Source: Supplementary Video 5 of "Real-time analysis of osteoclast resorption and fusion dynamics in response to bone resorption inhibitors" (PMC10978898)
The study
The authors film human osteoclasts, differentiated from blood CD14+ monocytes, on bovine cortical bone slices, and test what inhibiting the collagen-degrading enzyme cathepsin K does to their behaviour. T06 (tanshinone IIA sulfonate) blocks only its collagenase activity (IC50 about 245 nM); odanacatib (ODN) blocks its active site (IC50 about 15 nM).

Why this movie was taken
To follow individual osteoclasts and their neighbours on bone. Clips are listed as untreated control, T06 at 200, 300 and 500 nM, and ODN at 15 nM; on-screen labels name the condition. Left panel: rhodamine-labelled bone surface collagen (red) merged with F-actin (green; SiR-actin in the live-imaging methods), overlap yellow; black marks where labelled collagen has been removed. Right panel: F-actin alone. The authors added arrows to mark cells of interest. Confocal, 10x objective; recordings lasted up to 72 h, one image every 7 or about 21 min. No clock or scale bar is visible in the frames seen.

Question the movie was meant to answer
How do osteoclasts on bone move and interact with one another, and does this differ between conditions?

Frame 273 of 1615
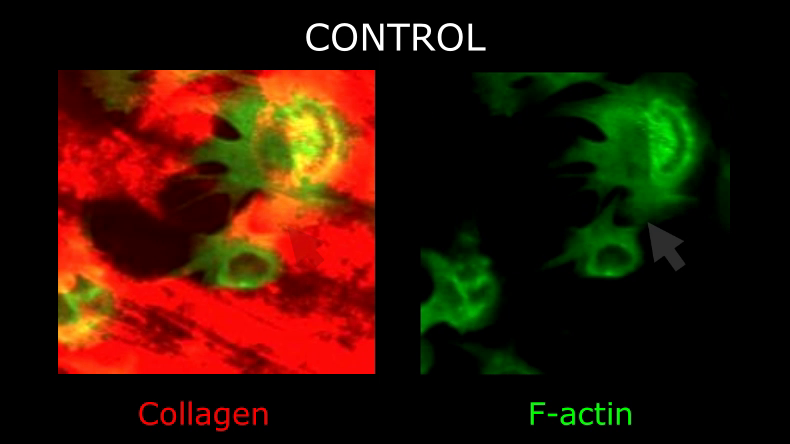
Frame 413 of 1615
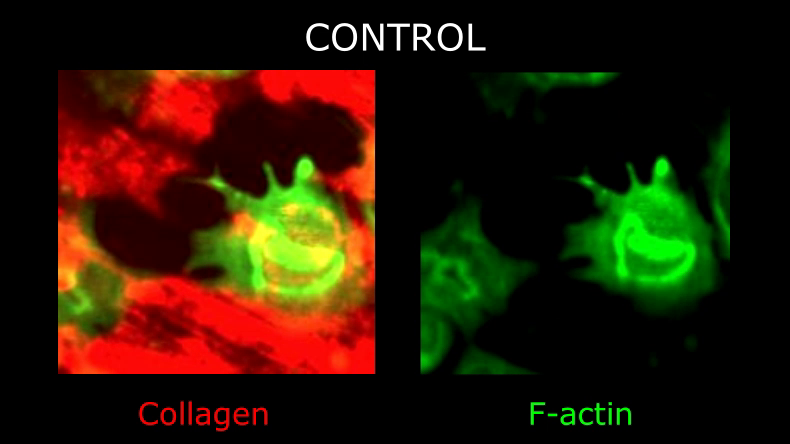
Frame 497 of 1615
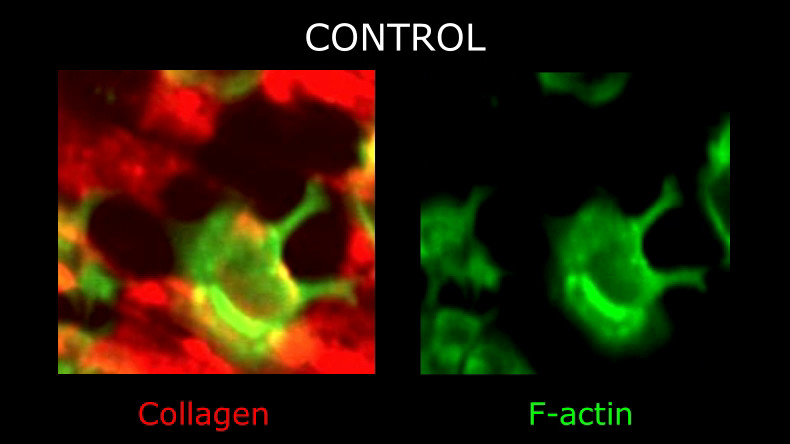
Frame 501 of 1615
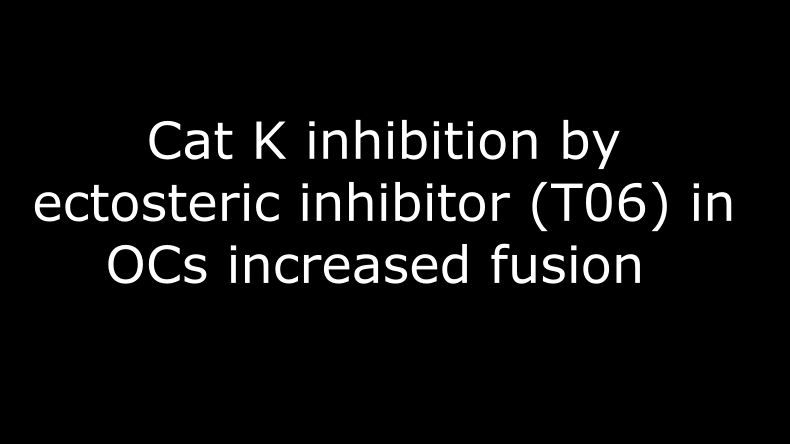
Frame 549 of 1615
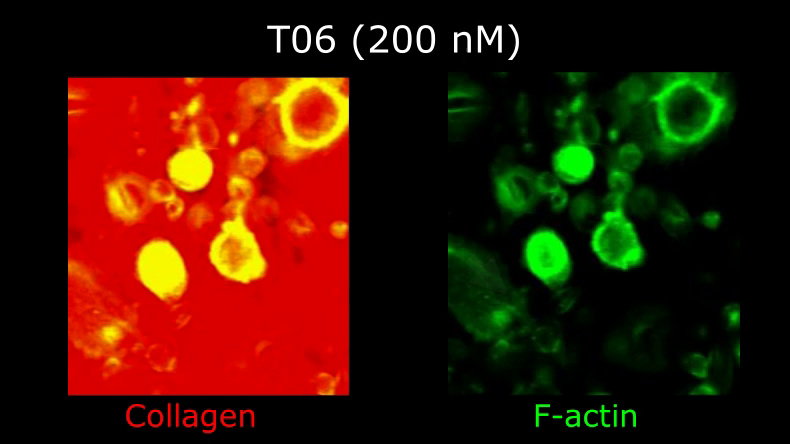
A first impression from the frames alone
The trailing part of the cell may detach by opening holes over collagen-free bone. Seen: the control cell's rear shows a small F-actin-free oval bounded by cell material at 272, a rounder one at 317 and a larger one at 361. By 406 only spikes and retraction fibres remain there. The 300 nM T06 cell surrounds an F-actin-free window over an old pit at 1032, the window is slit-like with lamella beyond it at 1076, and the area is open by 1121. Established: osteoclasts adhere largely through integrins that bind matrix ligands. Inference: a sheet stretched over ligand-poor, excavated bone may dewet, with holes opening and merging until only tethers remain. This differs from simple inward peeling of an edge and could help resorption drive its own forward movement. It appears with and without drug. I cannot be sure that the 272 and 317 openings are the same hole.

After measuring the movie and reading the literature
Openings behind osteoclasts are edge notches, not holes
In both filmed examples, the dark oval at the rear of a bone-eating cell is a bay in the cell's edge whose mouth narrows and widens as arms move, so neither shows the cell letting go of bone by opening holes in itself.

An osteoclast that moves while it resorbs must release its trailing part from the bone it has just dug. The first reader proposed that holes open in the sheet over collagen-free bone, widen, and leave tethers. What could not be tested comes first: there is no membrane dye or adhesion label, so mechanism is out of reach, and only two events, one per cell, were measured.

The ovals exist, but in 2 of 2 events the frames between the stills show a bay of the cell edge. In the control, the area is an open gap between retraction fibres at 292-307. A lamella re-spreads above it and an arm spreads on its left at 316-352, so it looks almost ringed; then it widens. Its narrowest passage to the outside was 30 px at 307, at least 9 at its tightest (346), and 36 at 373. The opening at 272 is a different gap, and the enclosed slits soon after lie between the two cells about to join.

The T06 event runs the wrong way for hole opening. At 1000 the whole pit is bare and the cell bridges above it. By 1018 the cell has advanced back over the pit, leaving one corner uncovered. Two arms converge across the mouth, which shrinks from 28 px at 1015 to 2-7.5 px at 1057-1081 while the bay stays 12-21 px wide. At 1084 an arm retracts and the mouth springs to 21 px. The bright collagen rim helps the bay look like a window.

Some results go the other way. A side-slit, cut off when a protrusion divides the T06 bay, does become enclosed on several frames. The tightest main mouth is 2-3 px, so a thin membrane could close it. Either would be a notch closing, not a hole forming.

Cleared bone is not required: the T06 cell and the control each carry bays over labelled collagen, although most other control bays were over cleared bone. In Videos 2 and 6, concave edges and tethers recur in 2 of 2 and a clear interior hole in 0 of 2, on sampled frames, with one ambiguous opening at frame 574 of Video 2. Three other movies were decoded but not examined.

The simplest account is stepwise rear retraction between attached arms, already described for trench-forming osteoclasts. Figs 6 and 7 of the source paper show these shapes as fusion images, and the text read does not discuss them. The hole-opening reading fails the first reader's own test for these two events.

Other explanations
1. Hole opening or dewetting of the trailing sheet over cleared bone (the first reader's idea). For: rounded dark ovals over cleared bone that end as tethers. Against: 2 of 2 named openings start as edge bays, the first reader's own refutation criterion. About 3% for these two events.

2. Gap between two unfused cells. Fits the enclosed gaps at 280-301 in the control, not the 307-373 bay or the T06 bay.

3. Continuous membrane with weak F-actin over the opening. Cannot be excluded in an F-actin-only movie. Against: sharp borders, and the same areas are plainly open to the outside at 304-307 and 1084-1099. About 5%.

4. Cleared bone specifically makes the edge give way. In the T06 clip the main bay lies over cleared bone (cleared fraction mostly 0.9-1.0; 0.68 at 1036). Other bays on the same cell lie over labelled collagen (fraction 0.0 near x308-320, y224-232 at 1018, 1024, 1072, 1090), and the control has one near (350,187-199) with fraction 0.0-0.25 at 370-406. So cleared bone is not required. For this rival: most other control bays were over cleared bone. A bias cannot be tested fairly because the rear faces the pits the cell has made.

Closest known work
Nearest opened paper: PMC8042231 (passages), a review stating that the rear of trench-forming osteoclasts moves in intermittent, abrupt steps, stretching then retracting; stretching is ascribed to rear attachment (alphavbeta3 integrin abundant at the rear), retraction to disassembly of adhesions. Same: a tethered rear that lets go in steps. Different: the passages read do not describe bay shape. Left as new: nothing beyond this shape detail.

PMC5482982 (opened, passages): time-lapse on rhodamine-labelled bone; the rear actin zone follows with a variable lag. Same assay and behaviour.

PMC8391736 (abstract only): cells on structured substrates form invaginated actin arcs. Same general geometry, different cell type.

PMC5490010 (abstract only): cellular dewetting in endothelial tunnels with an actomyosin cable. The true hole-opening precedent; not what these two events show.

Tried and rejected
Enclosed-region counts: the main bays are not enclosed; a side-slit of the T06 bay is, on several frames. First mouth-width run: seeds were off the main bays (the T06 seed appears to have landed in the side-slit, the control seed off the bay), so it was redone in a check. Registration of left and right panels was good for T06 (r about 0.97) but poor for the control (0.78-0.87), so collagen and actin were compared within the merged panel. Notch-versus-cleared-bone comparison depends on thresholds and is confounded by position; used only for counter-examples. An automatic hole scan of Video 3, S1 and S2 was not run.

